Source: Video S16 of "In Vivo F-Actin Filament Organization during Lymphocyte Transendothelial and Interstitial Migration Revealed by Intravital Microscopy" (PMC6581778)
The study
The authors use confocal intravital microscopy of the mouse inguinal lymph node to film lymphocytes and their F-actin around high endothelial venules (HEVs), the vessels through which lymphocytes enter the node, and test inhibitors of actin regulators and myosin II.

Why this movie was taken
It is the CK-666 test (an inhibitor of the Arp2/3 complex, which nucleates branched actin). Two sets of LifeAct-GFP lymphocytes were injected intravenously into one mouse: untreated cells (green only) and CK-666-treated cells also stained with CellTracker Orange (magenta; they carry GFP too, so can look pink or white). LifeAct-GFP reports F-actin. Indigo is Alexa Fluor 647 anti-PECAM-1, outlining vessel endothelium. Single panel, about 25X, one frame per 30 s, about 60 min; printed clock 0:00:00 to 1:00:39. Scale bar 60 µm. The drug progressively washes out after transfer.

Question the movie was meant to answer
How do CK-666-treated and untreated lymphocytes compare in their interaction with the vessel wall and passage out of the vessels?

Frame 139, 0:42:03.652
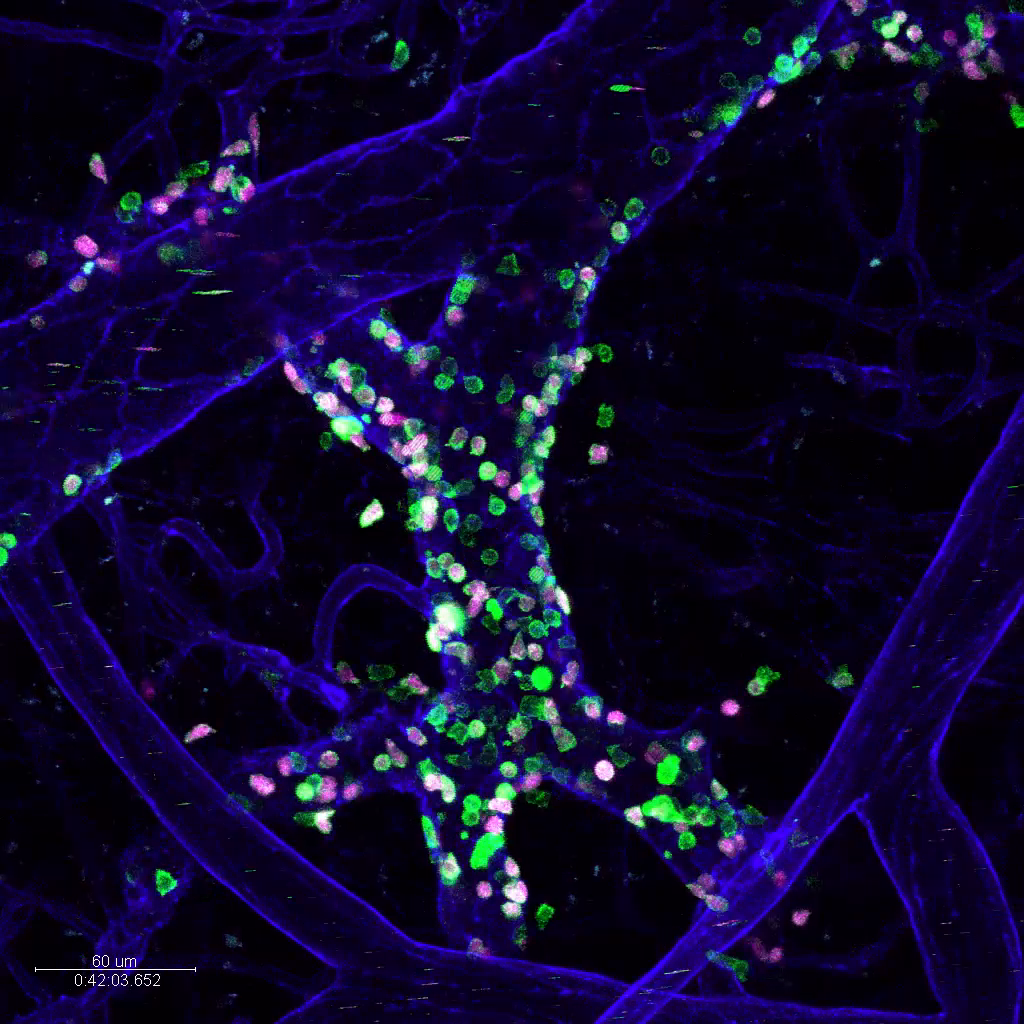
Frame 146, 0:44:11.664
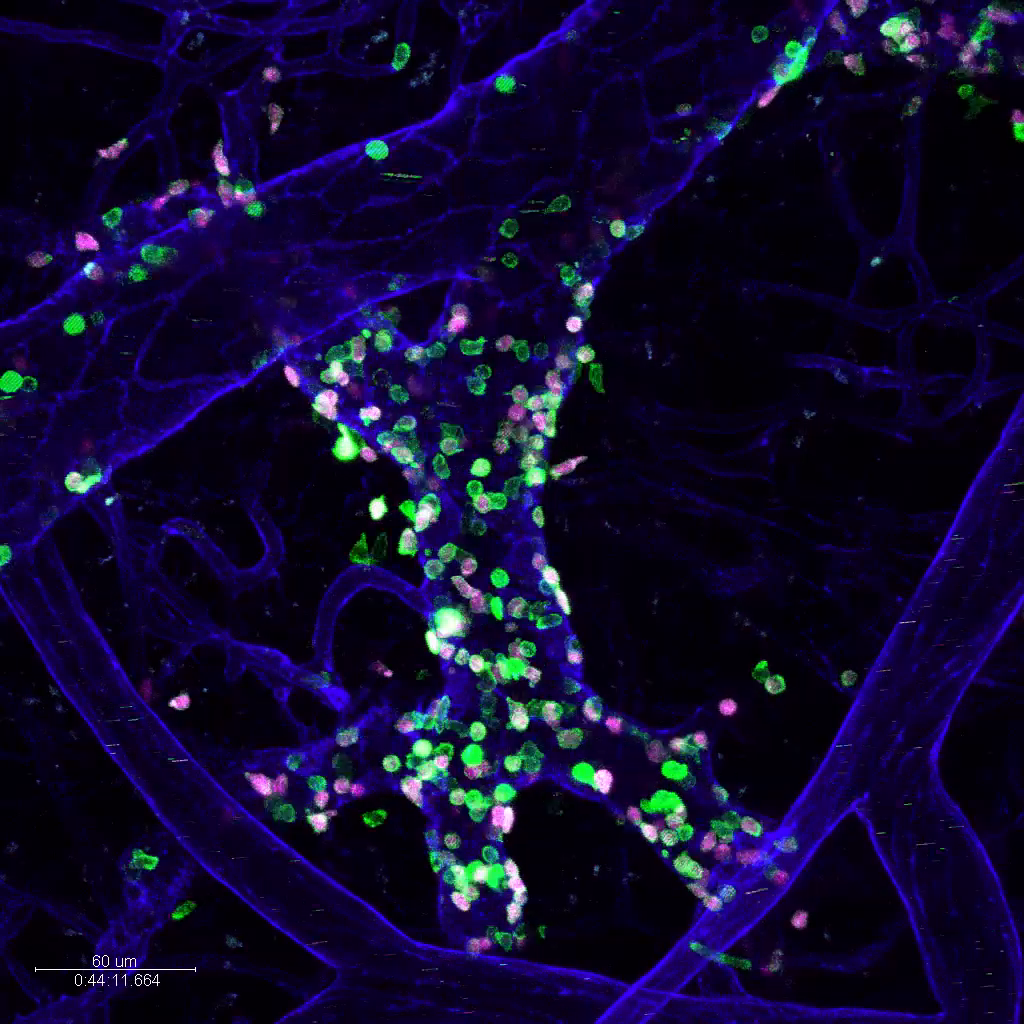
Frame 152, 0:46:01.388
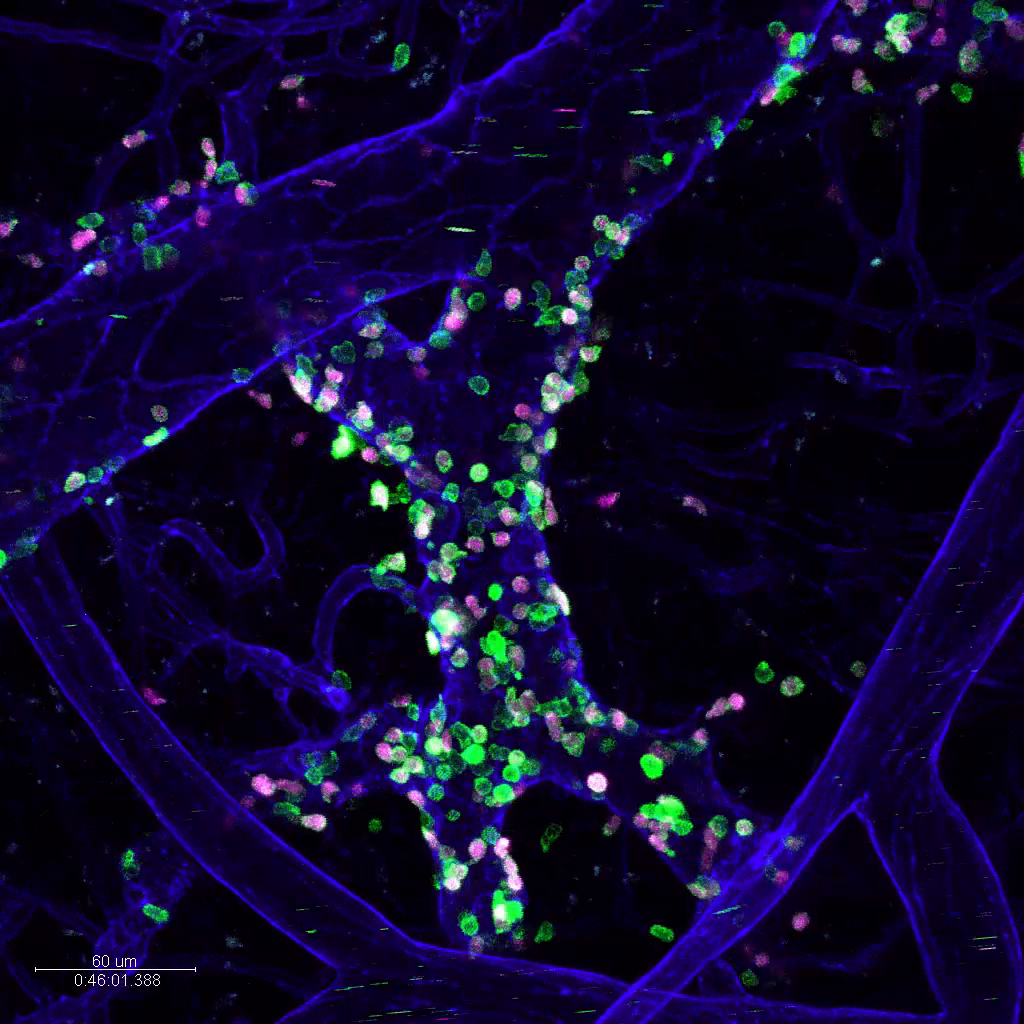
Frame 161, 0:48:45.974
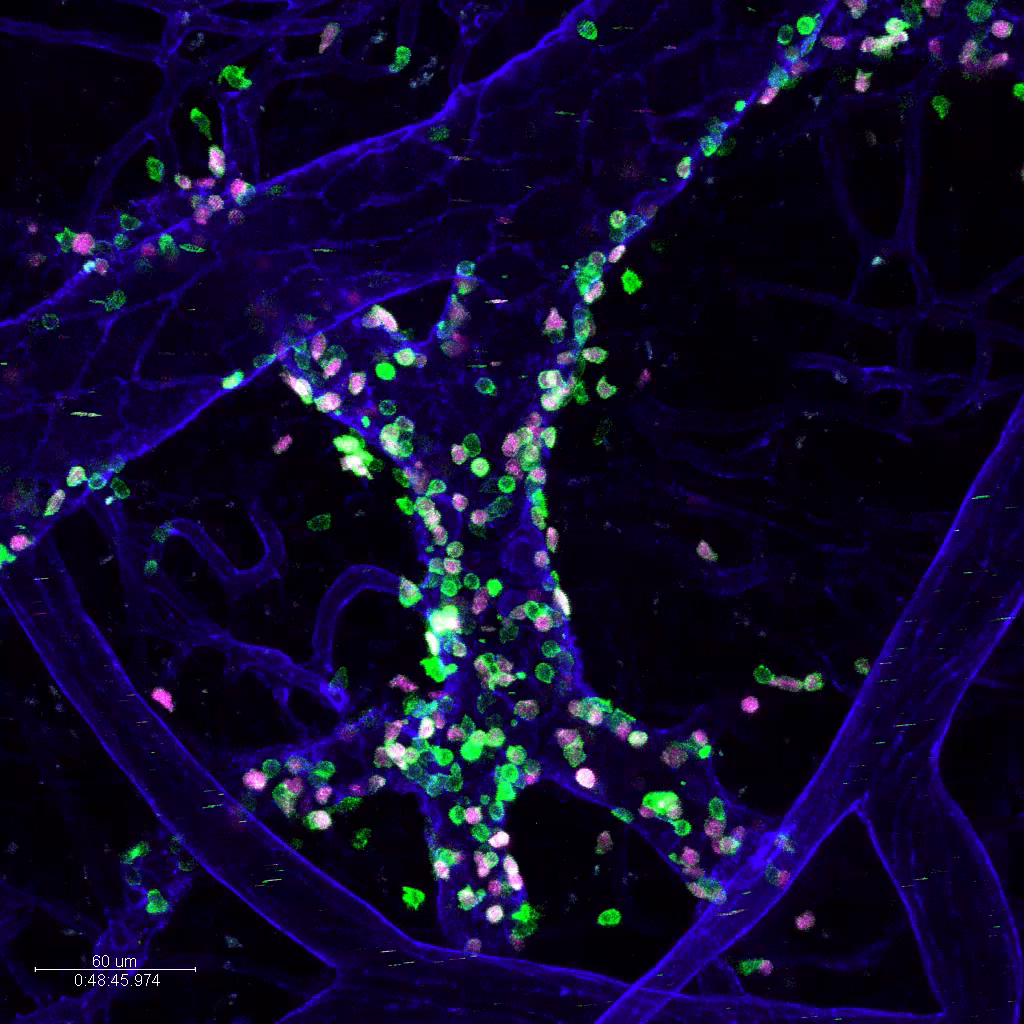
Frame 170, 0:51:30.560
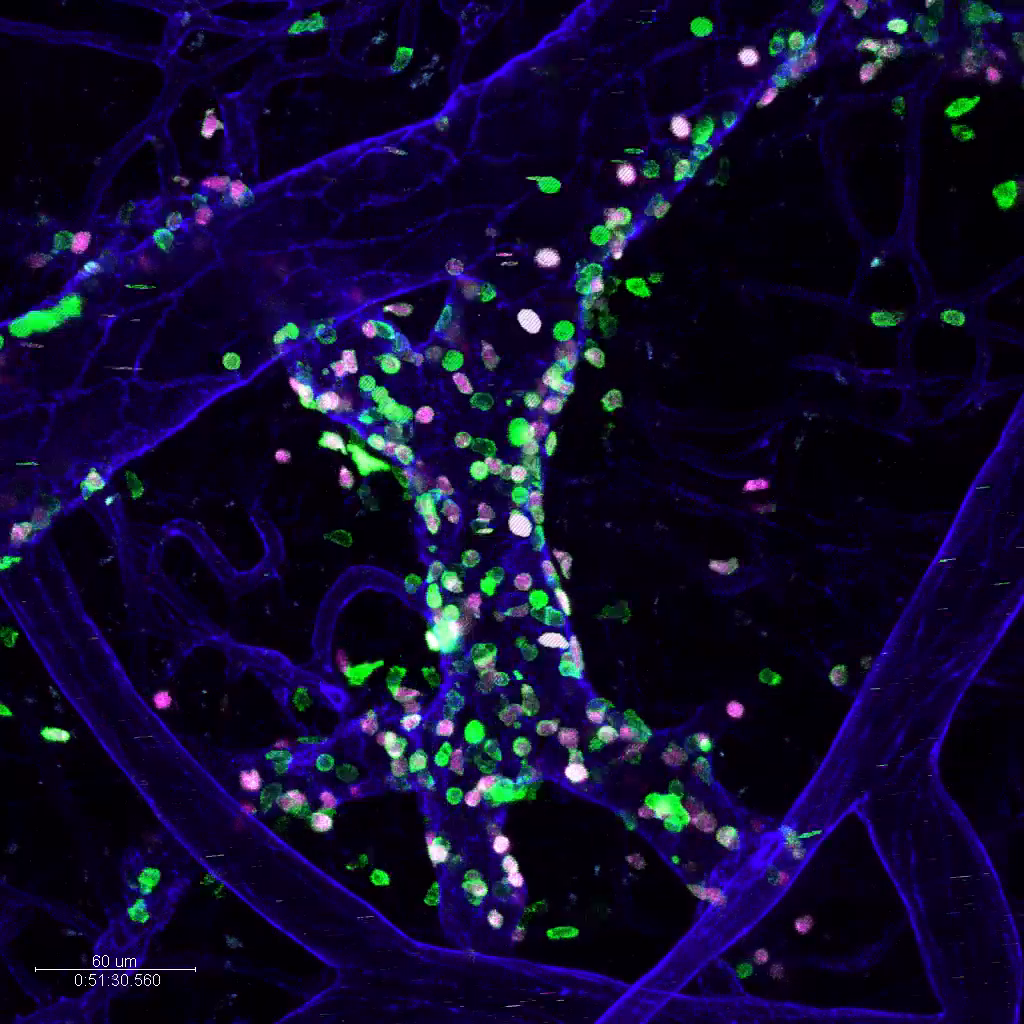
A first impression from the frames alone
Untreated cells appear to dominate the more distant tissue although treated cells outnumber them in the HEV. The earlier counts covered only the area around the trunk, where treated and untreated cells outside were nearly equal. Late in the movie, the scattered cells outside the wide vessel near its upper tributary, and the slowly growing group in the far lower corner, are mostly LifeAct-GFP cells without visible CellTracker. Notes put the HEV at roughly 1.6 treated cells per untreated one. If the distant excess is real, the Arp2/3 effect may show as poorer dispersal or directional persistence after exit rather than as failed adhesion or crossing. That would be missed by counting cells near the wall. Different entry vessels, different depths or earlier arrival of untreated cells could give the same picture.

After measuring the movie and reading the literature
Distant tissue: green patches, no measured dispersal defect
In one film, untreated cells outnumber CK-666-treated cells in two patches of lymph-node tissue, but over all tissue beyond 10 µm from the venule the counts are equal (41 treated, 42 untreated), and treated cells outside the vessel showed no measurable loss of speed, straightness or reach.

In this film CK-666-treated lymphocytes (dyed) and untreated ones share the same venules. The first reader noticed that late in the hour the cells far from the trunk look mostly untreated, and suggested that treated cells get out but disperse poorly. Depth, a dye swap, drug washout and a second CK-666 film could not be tested.

The impression is right in places. At the upper right, 9 of 10 tracked cells beyond 10 µm from the wall are untreated, and between the lower branches 8 of 11. Over the whole field it does not hold: 41 treated and 42 untreated cells went beyond 10 µm. At 20-40 µm untreated cells lead (10 treated, 21 untreated); beyond 40 µm treated cells do (11 to 7). Near and far do not differ significantly (p=0.28). The 'far lower corner' group sits over a separate venule segment that holds few treated cells. A conspicuous green cell far to the right is lodged in a capillary, and at least two upper-right untreated cells first appear at the frame edge. Without edge and capillary cells the count beyond 20 µm is 21 treated to 20 untreated. Dye signal does not fade with distance.

What remains is a modest shift between vessel and tissue: about 1.6-2.2 treated per untreated in the HEV against 1:1. Its significance depends on the HEV estimate (p=0.15 to 0.014), and a stricter colour threshold weakens the HEV excess itself. Fewer treated exits would give this, and the paper plots fewer CK-666 exits in Figure 6D and longer ones in 6E. I did not count exits here. The near-wall cells (28 treated, 19 untreated) are close to the HEV ratio, which counts against exit failure alone.

Dispersal was tested directly. Treated and untreated cells outside had similar speed, 5-minute displacement and straightness (all p>0.1; 51 and 35 cells). Of cells first tracked near a wall, 9 of 57 treated and 5 of 36 untreated went beyond 20 µm. A large defect is unlikely; a small or early one is not excluded.

The method finds the pattern elsewhere: under SMIFH2, near-wall cells were 23 treated to 10 untreated and farther ones 7 to 27 (one is a speck, some untreated lie on capillaries), while the latrunculin and blebbistatin films show no fall with distance. That is one film with lighter checks.

Verdict: patches are real; the general claim and the dispersal reading are not supported; the likely residual, reduced exit, is already in the paper.

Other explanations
1. Poorer dispersal or persistence of treated cells after exit (first reader), about 12%. For: upper right 1T/9U beside an HEV segment about 3:1 treated; 20-40 µm band 10T/21U; near band 28T/19U; untreated median maximum distance 18.4 against 12.2 µm (p=0.18). Against: speed, displacement, straightness and the fraction reaching 20 µm are not different; beyond 40 µm 11T/7U.
2. Different entry vessels and off-field sources, about 60% for at least part of the patches (compatible with the best explanation). For: at least two upper-right untreated cells first appear at the right frame edge (x=1014, 1020); removing edge and capillary cells cuts untreated beyond 20 µm from 28 to 20 and treated not at all; lower-left segment mostly untreated. Against: some upper-right untreated cells start within 10 µm of the wall.
3. Depth or dye loss hides treated cells: under 10%. Treated CellTracker signal does not fall with distance; depth itself untested.
4. Earlier arrival of untreated cells: unlikely. First appearances of cells that reached over 10 µm: 29T/26U before frame 137, 14/13 at 137-160, 8/19 at 161-180, 9/4 at 181-200: a short untreated burst, not a lead.
5. B/T subset differences in mixed splenic lymphocytes: untestable here.

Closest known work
Nearest: PMC6581778 (opened), the source; reports fewer and slower CK-666 exits, not the ratio against distance. What is left as new is only a mostly negative measurement from one film: no measured dispersal difference.
PMC9715433, Choe 2021 (opened, passages): T and B cells leave HEVs at hot spots after crawling in a perivascular channel, and it cites perivascular trapping within 20 µm; same compartment and a possible reason for patchy exit, but no Arp2/3 inhibition in the passages read.
PMC11486666, FMNL1/mDia1 2024 (opened, passages): both formins needed for efficient T-cell migration; lymph-node motility measured; bears on the SMIFH2 movie, not CK-666.
PMC10287756, ARPC5 deficiency (opened, passages): fibroblast and neutrophil motility defects; no lymph-node dispersal in the passages read.
PMC4865483 (opened; no match to actin terms).
PMC11316031 (search opening only): CK-666 acts differently on Arp2/3 iso-complexes.
Six searches found no ratio of treated to untreated cells against distance from HEVs under CK-666.

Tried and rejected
Per-frame counts by distance: not used as main evidence because stationary cells and specks are counted repeatedly. Mean-colour HEV calls (about 3:1): rejected because neighbours' dye inflates them; core colour used instead. Specks and noise tracks removed by eye. Dye fading with distance and an early untreated lead: not supported. Six literature searches found nothing closer.

